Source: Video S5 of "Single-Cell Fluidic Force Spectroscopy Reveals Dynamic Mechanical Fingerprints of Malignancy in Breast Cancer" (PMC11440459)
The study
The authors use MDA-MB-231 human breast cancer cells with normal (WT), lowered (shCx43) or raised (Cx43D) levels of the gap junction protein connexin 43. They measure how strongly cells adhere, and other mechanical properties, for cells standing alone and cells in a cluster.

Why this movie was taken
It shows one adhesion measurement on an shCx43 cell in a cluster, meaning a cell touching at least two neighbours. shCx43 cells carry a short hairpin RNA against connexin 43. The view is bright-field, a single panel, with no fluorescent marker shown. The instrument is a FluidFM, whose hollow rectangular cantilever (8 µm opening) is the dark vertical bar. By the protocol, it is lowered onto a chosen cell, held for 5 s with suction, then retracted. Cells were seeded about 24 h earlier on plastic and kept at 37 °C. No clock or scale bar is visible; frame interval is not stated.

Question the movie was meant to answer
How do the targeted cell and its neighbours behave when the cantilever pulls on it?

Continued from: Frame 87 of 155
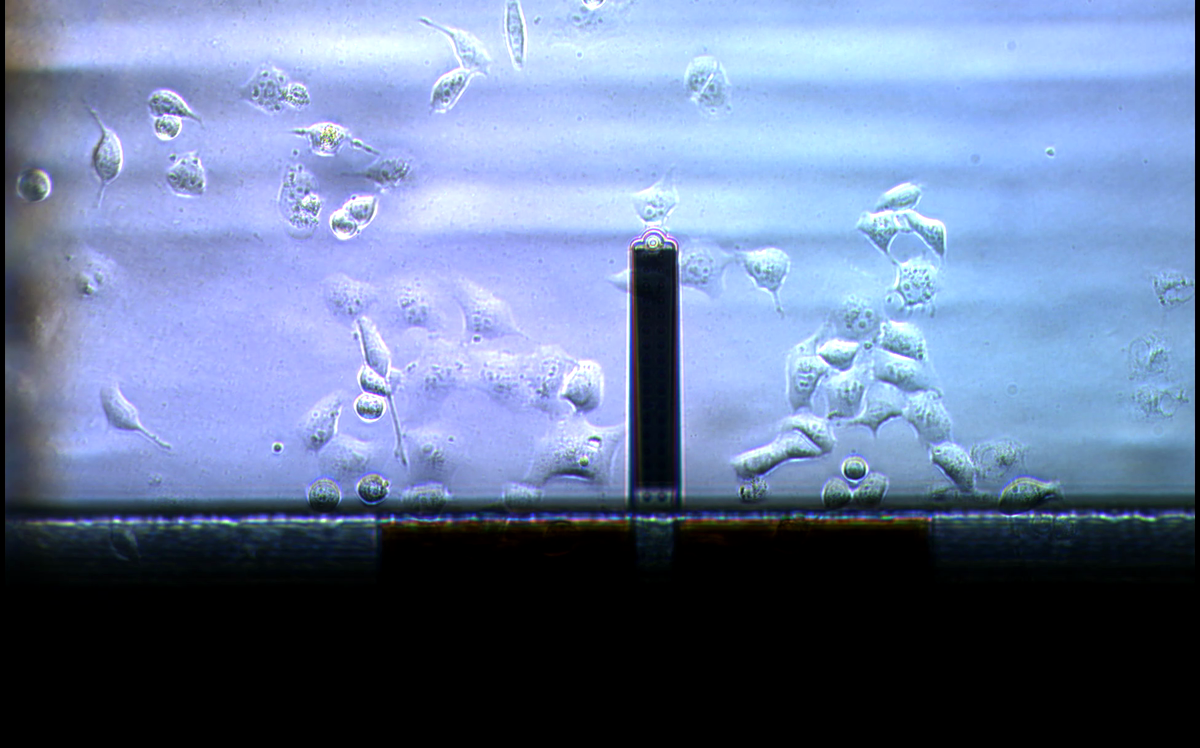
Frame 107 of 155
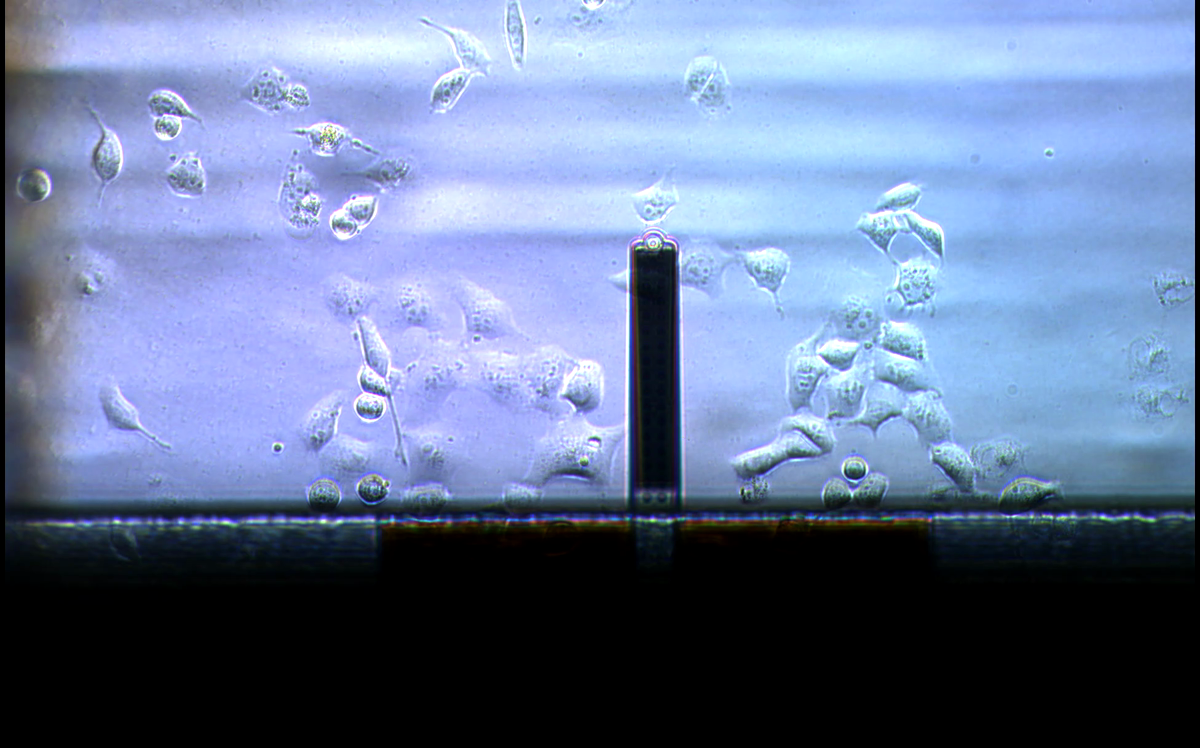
The cell just beyond the tip becomes free of the target during this interval. Its last clear strands toward the tip disappear between about frames 92 and 100, leaving only faint stubs, and by frame 107 its base is a smooth, rounded, bright-edged margin separated from the cantilever by a narrow gap. The cell is more compact and refractile, as expected when a margin loses its attachment and cortical tension draws it in and thickens it. Its far corners hold, so this is local retraction and not detachment.

The target has therefore probably parted from this neighbour. The granular cell keeps its link to the pear-shaped cell and the lower pointed edge stays anchored. In the patch on the cantilever's other side, a vacuole-containing cell keeps its concave, tensioned-looking edges.

In the small ring beyond the pear-shaped cell, the untouched cell narrows further into a spindle and its contact with its partner thins. Shape changes of this size can thus occur without the cantilever, which makes the vanished strands better evidence of broken contact than the compaction itself.

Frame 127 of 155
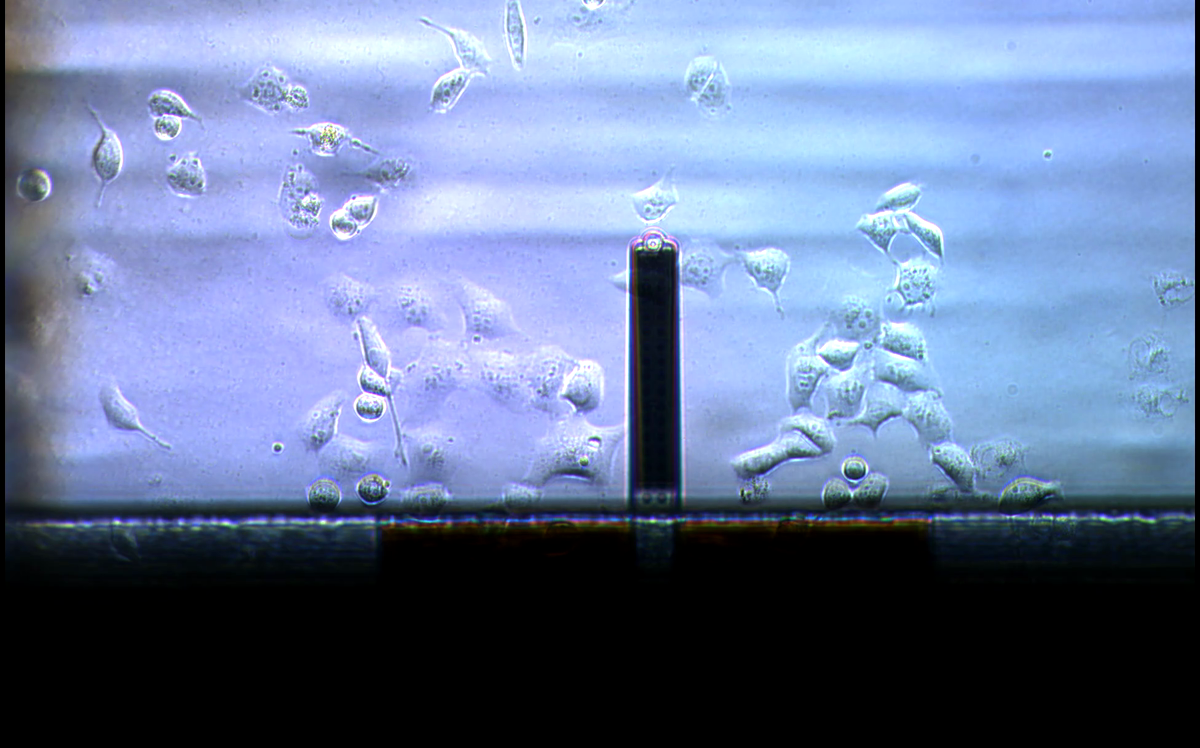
The cell just beyond the tip settles after losing its contact with the target. Its base is already free of the cantilever and withdraws only slightly more, and the faint stubs left by the strands fade, so most of the recoil is over. The margin stays smooth and bright-edged and the far corners remain anchored, which fits cortical tension coming back into balance with the remaining substrate adhesions. Nothing pulls this cell toward the tip any longer.

The granular cell keeps its link to the pear-shaped neighbour and the lower pointed edge stays put. The ring at the opening looks less regular inside by frame 127, which could be target material gathered there or a further change in tip height.

The distant spindle-shaped cell keeps its long process, while the narrowing cell in the untouched ring keeps thinning a little more. The neighbour's strong grip on the plastic and the weakness of its contact with the target remain alternative reasons why the target, and not the neighbour, gave way.

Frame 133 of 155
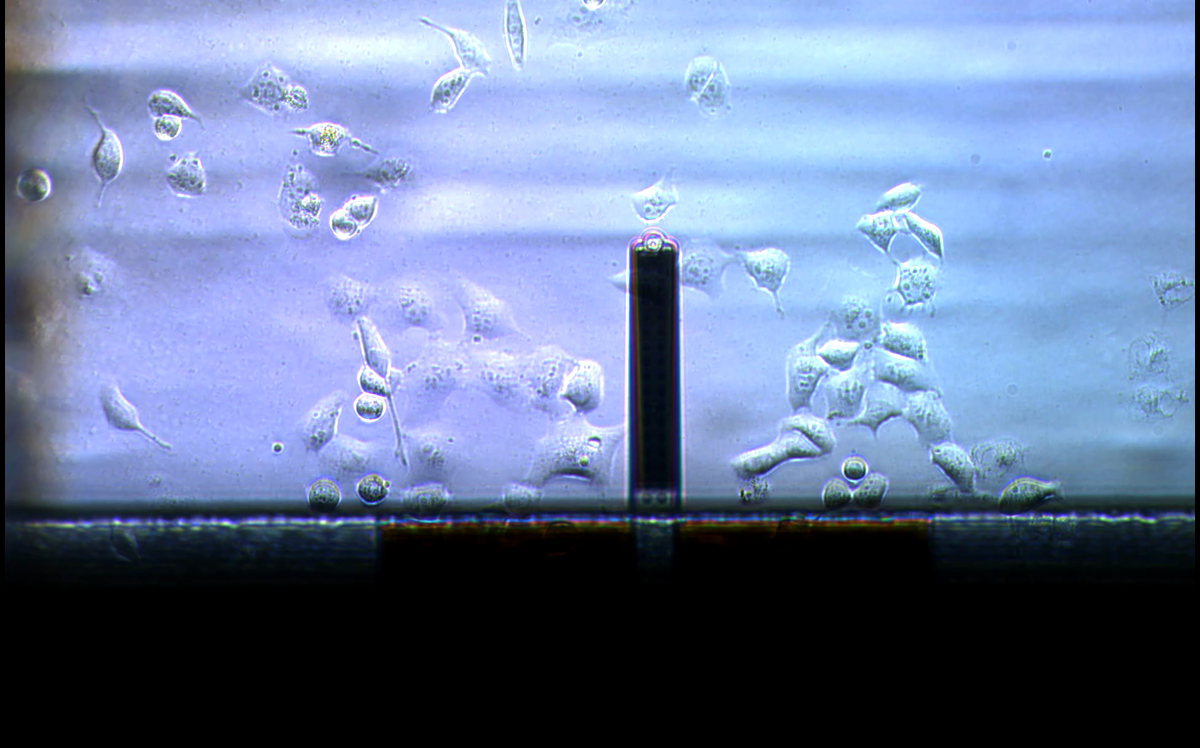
The shCx43 group is at rest over these six frame steps. The cell just beyond the tip keeps its compact shape, its smooth free base and its pointed upper corners, with the gap to the cantilever unchanged. Its recoil has therefore essentially finished, and cortical tension is balanced by the adhesions that remain. No further adhesion slips at its far edge.

The granular cell keeps its link to the pear-shaped neighbour, and the lower pointed edge stays anchored on the opposite side. Distant clusters keep their borders and fine edge fibres; only illumination shifts over them. The ring at the opening keeps the irregular interior it had at frame 127, and the target itself cannot be made out. The stillness suggests that the contact with this neighbour is already broken, so it no longer tests how strong that contact was.

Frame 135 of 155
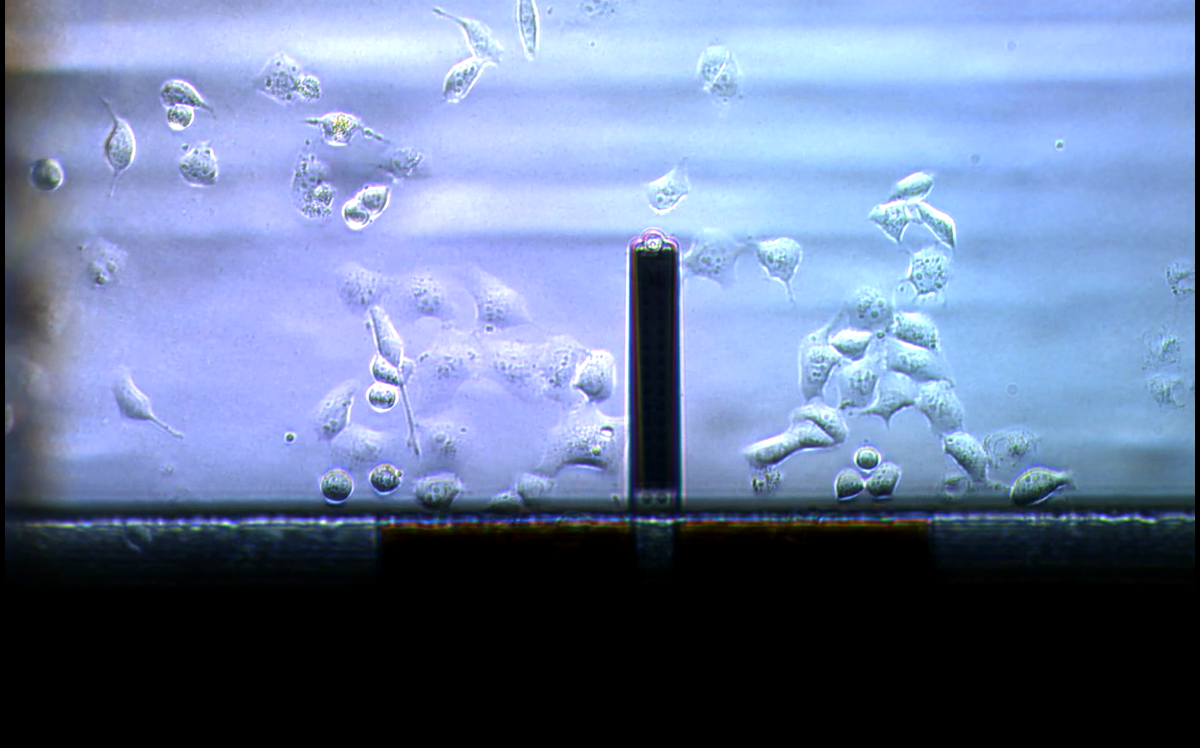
The shCx43 neighbours stay with the plastic as it moves under the cantilever, so none of them is held by the tip. Cells across the whole field shift together by the same small amount, including the distant spindle-shaped cell, so this is dish movement and not migration. The cell beyond the tip moves with them and the existing gap at its base widens, with no visible strand across it. The granular cell keeps its link to the pear-shaped neighbour.

The ring stays on the cantilever with its irregular interior unchanged. The target has therefore probably been freed from both the plastic and this neighbour, and may still be held at the aperture, although its body is not directly visible. The lower pointed edge is no longer exposed on the opposite side, but the same shift would carry it under the bar.

The cell beyond the tip keeps the compact body and long far corner it had before the dish moved. Its retraction was thus a lasting change of its near margin, held in place by adhesions at the far side.

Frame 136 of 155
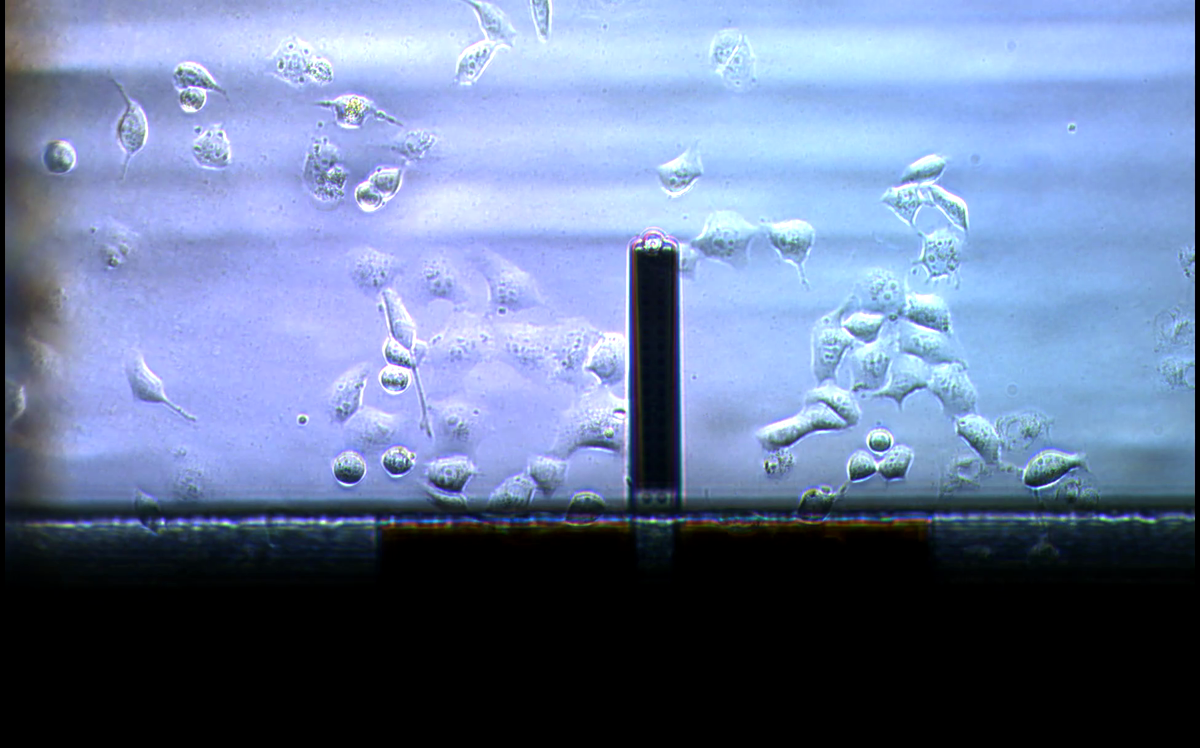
The shCx43 target has probably come off the plastic without taking its neighbours along. As the dish keeps moving, every cell in the field is carried by the same amount, while the ring stays at the cantilever's opening. The gap beyond the tip widens, and the area that should have lain under the opening now looks bare, with no cell body left there and no strand to the cell beyond. This strengthens the case for detachment, although the target itself is still not clearly visible at the aperture.

The cell beyond the tip keeps its compact body and pointed corners, and the granular cell keeps its link to the pear-shaped neighbour. Their substrate adhesions have therefore outlasted any pull through shared contacts, even though the first of them lost its contact and drew back its near margin. A small textured patch now emerges beside the cantilever's shaft, next to the granular cell. It could be a previously hidden cell margin or a fragment left by the target, so a clean removal cannot be assumed.

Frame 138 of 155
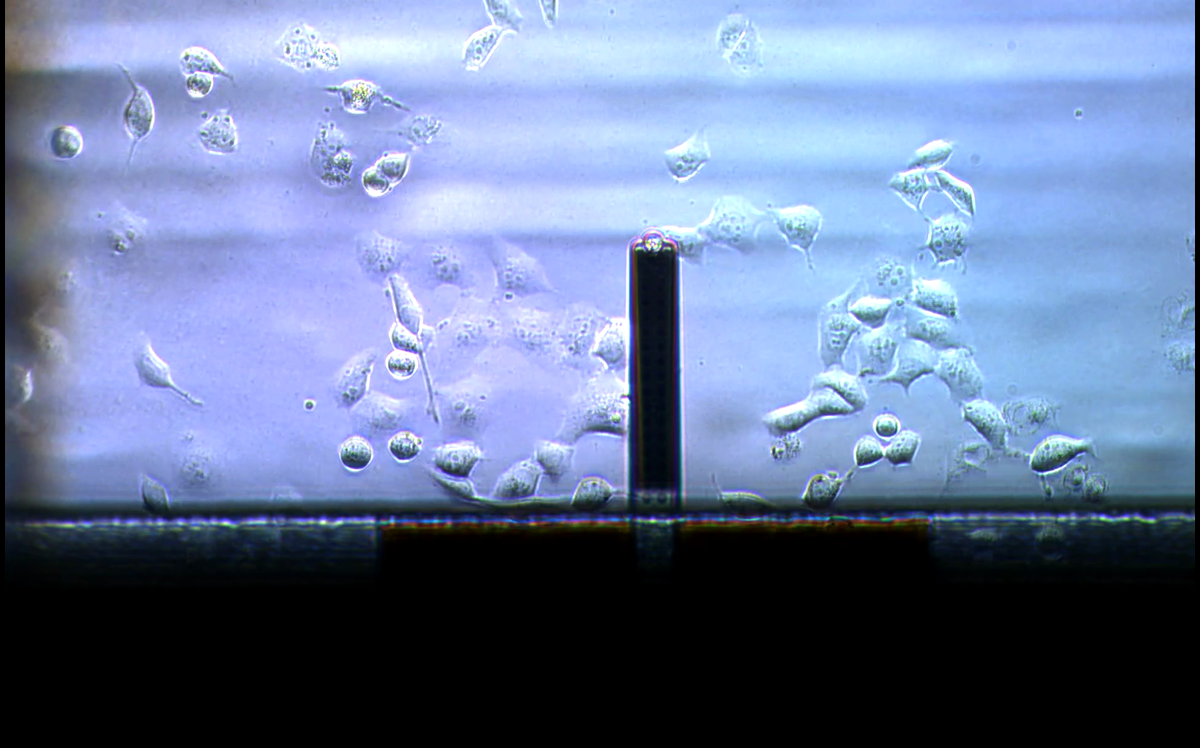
The shCx43 neighbours stay spread and linked after the probable removal of the target, so their adhesions to the plastic and to each other have outlasted the pull. Over these two frame steps all cells are again carried together by the dish, and no cell rounds, recoils or trails toward the tip. The granular cell keeps its link to the pear-shaped cell, and the cell beyond the tip keeps its corners across bare plastic.

The textured patch beside the shaft is now exposed as a thin, cell-like sheet next to the granular cell, and it moves with the dish. It is therefore more likely a substrate-attached neighbour or margin hidden by the cantilever than the fragment suggested earlier, although part of the target left behind cannot be excluded. If it was a neighbour, it too probably gave up its contact with the target rather than its own hold on the plastic. The target's own shape at the opening remains unreadable.

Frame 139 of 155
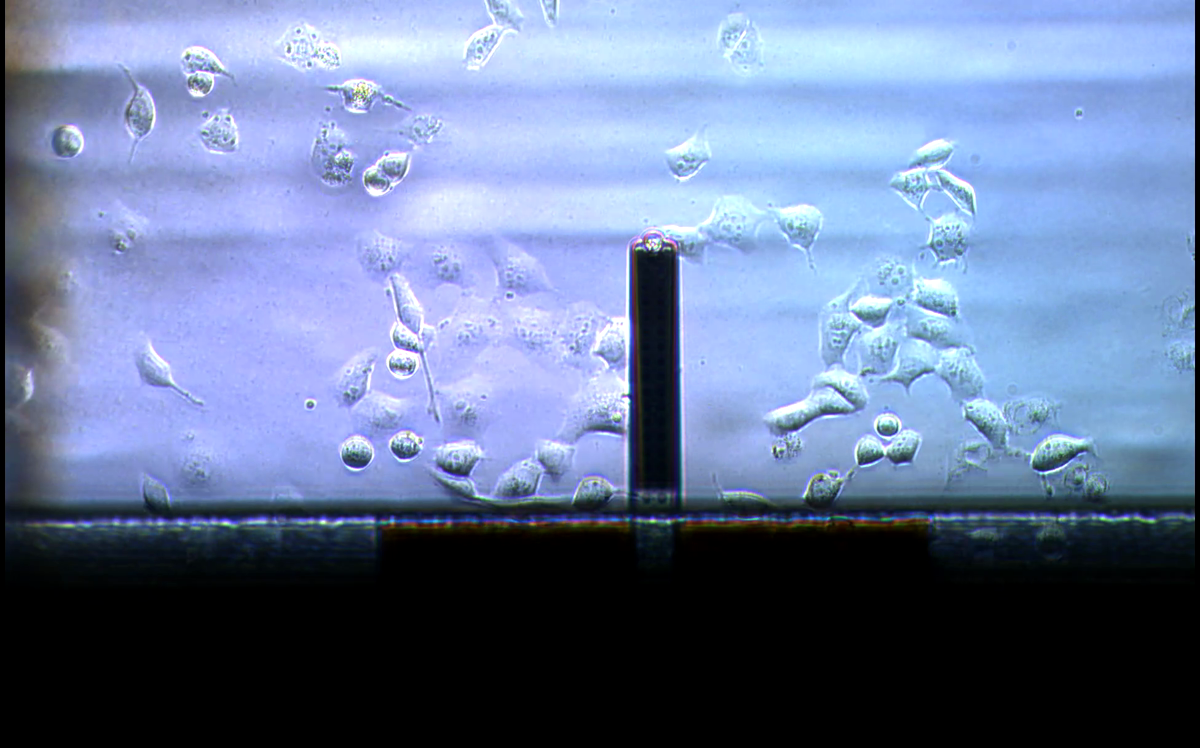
The shCx43 neighbours do not visibly change over this single frame step, so they appear to have settled back under their own adhesions and cortical tension with no delayed recoil. The dish carries the whole field only very slightly here. The cell beyond the tip keeps its pointed corners, and the thin sheet beside the shaft stays continuous with the granular cell, which is still joined to the pear-shaped one.

In the patch on the cantilever's other side, the vacuole-containing cell keeps its concave, tensioned-looking margin, and even the rounded cells stay in place, so the shaft is not visibly dragging or peeling cells as they pass beneath it.

The ring at the opening is unchanged and still does not reveal the target's shape. The stillness fits a local break of the target's contacts, but does not show whether those contacts were weak or simply weaker than the neighbours' hold on the plastic.

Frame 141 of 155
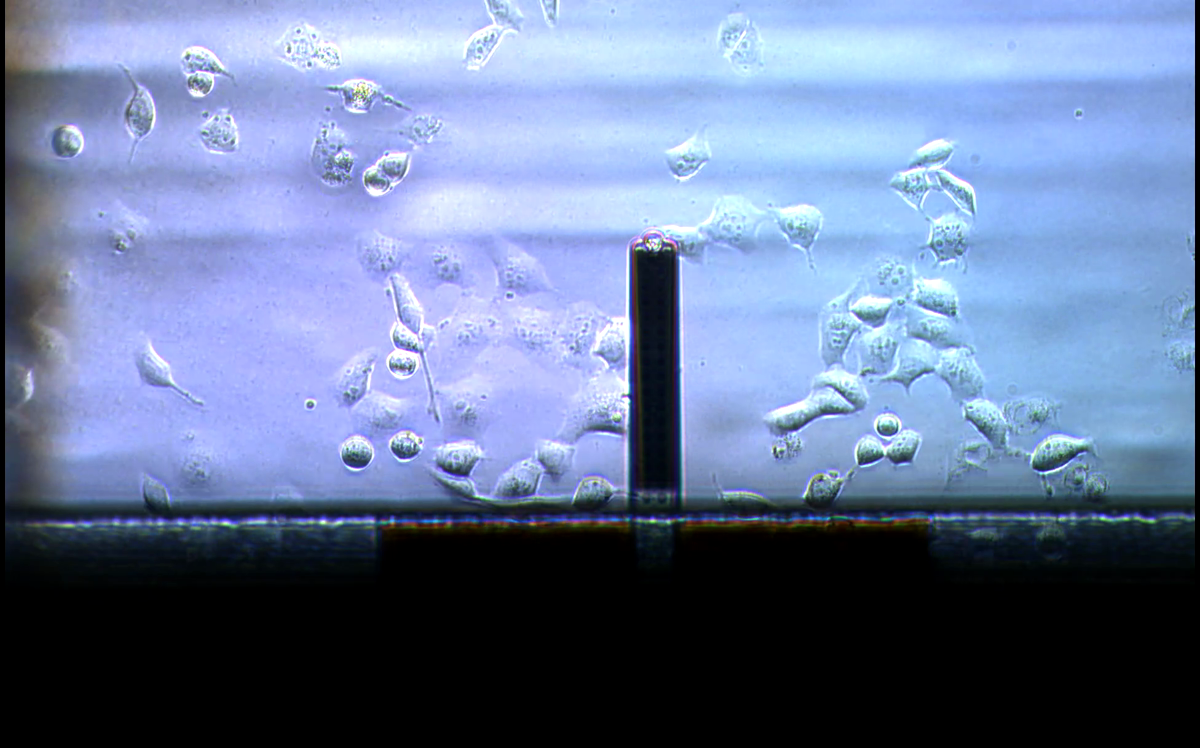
The shCx43 neighbours remain at rest over these two frame steps, and the dish movement that carried the field has essentially stopped. The cell beyond the tip keeps its compact body and pointed corners across bare plastic, and the thin sheet, granular cell and pear-shaped cell stay joined in a chain. No margin creeps back or springs away, so the earlier retraction of the cell beyond the tip has neither reversed nor continued.

Far from the cantilever, the rounded cell and the spindle-shaped cell with two thin processes are also unchanged; only the illumination shifts around them. The one active place is the opening, where a dark spot inside the ring deepens although the dish and the cantilever are both still. Soft material is therefore probably moving there, most simply the captured target deforming under suction, although its outline cannot be seen. The neighbours' stillness adds no new evidence on how strong its contacts were, only that their loss has not visibly destabilised them so far.

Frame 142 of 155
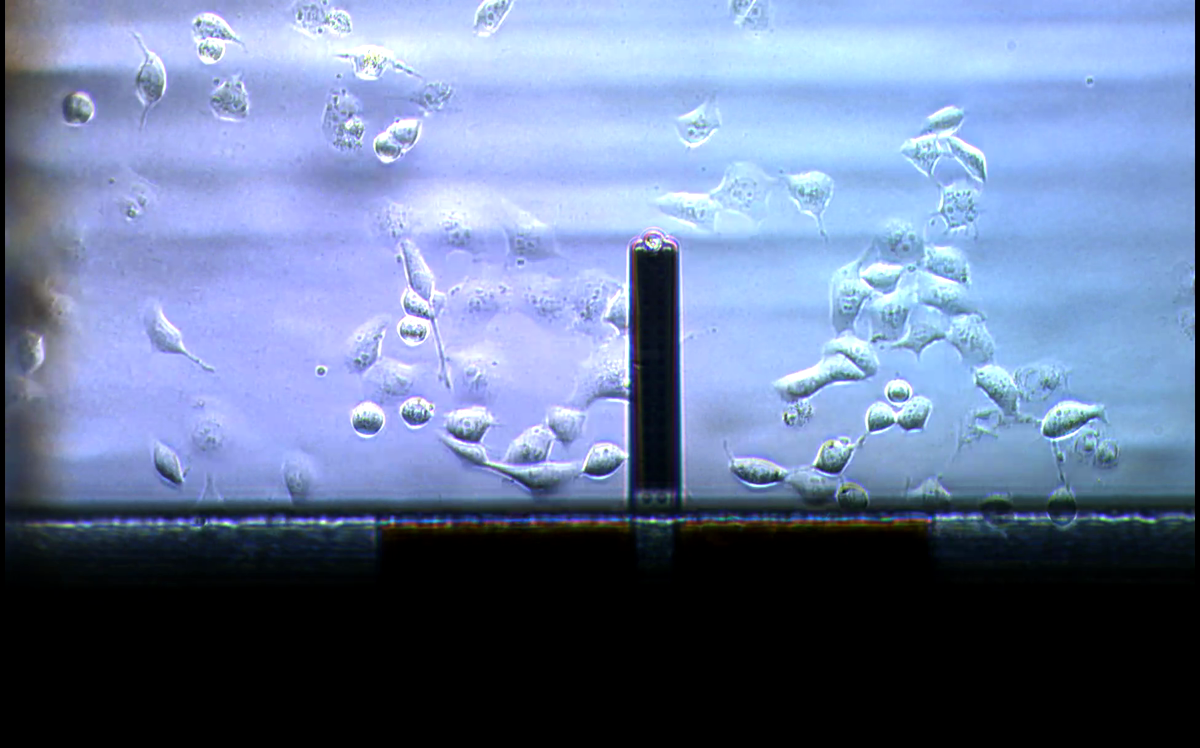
The shCx43 target's former neighbours remain intact and anchored as a larger dish movement carries them clear of the cantilever, so the pause at frame 141 was not the end of that movement. The sheet beside the shaft is now uncovered as a whole cell with a tapered free end, still joined to the granular cell and through it to the pear-shaped one. It is therefore an attached neighbour and not a fragment of the target.

Between that tapered end and the cell that lay beyond the tip there is only bare plastic, with no visible body, footprint or tether. This strengthens the case that the target came away alone, its contacts probably breaking before its neighbours' integrin adhesions did. The lobed rim belongs to the cantilever, as empty tips show the same rim. The irregular material with its dark spot inside the ring stays on the cantilever while the plastic slides past, so it is probably the captured cell or part of it. Even rounded cells elsewhere travel with the dish, so they too are attached.

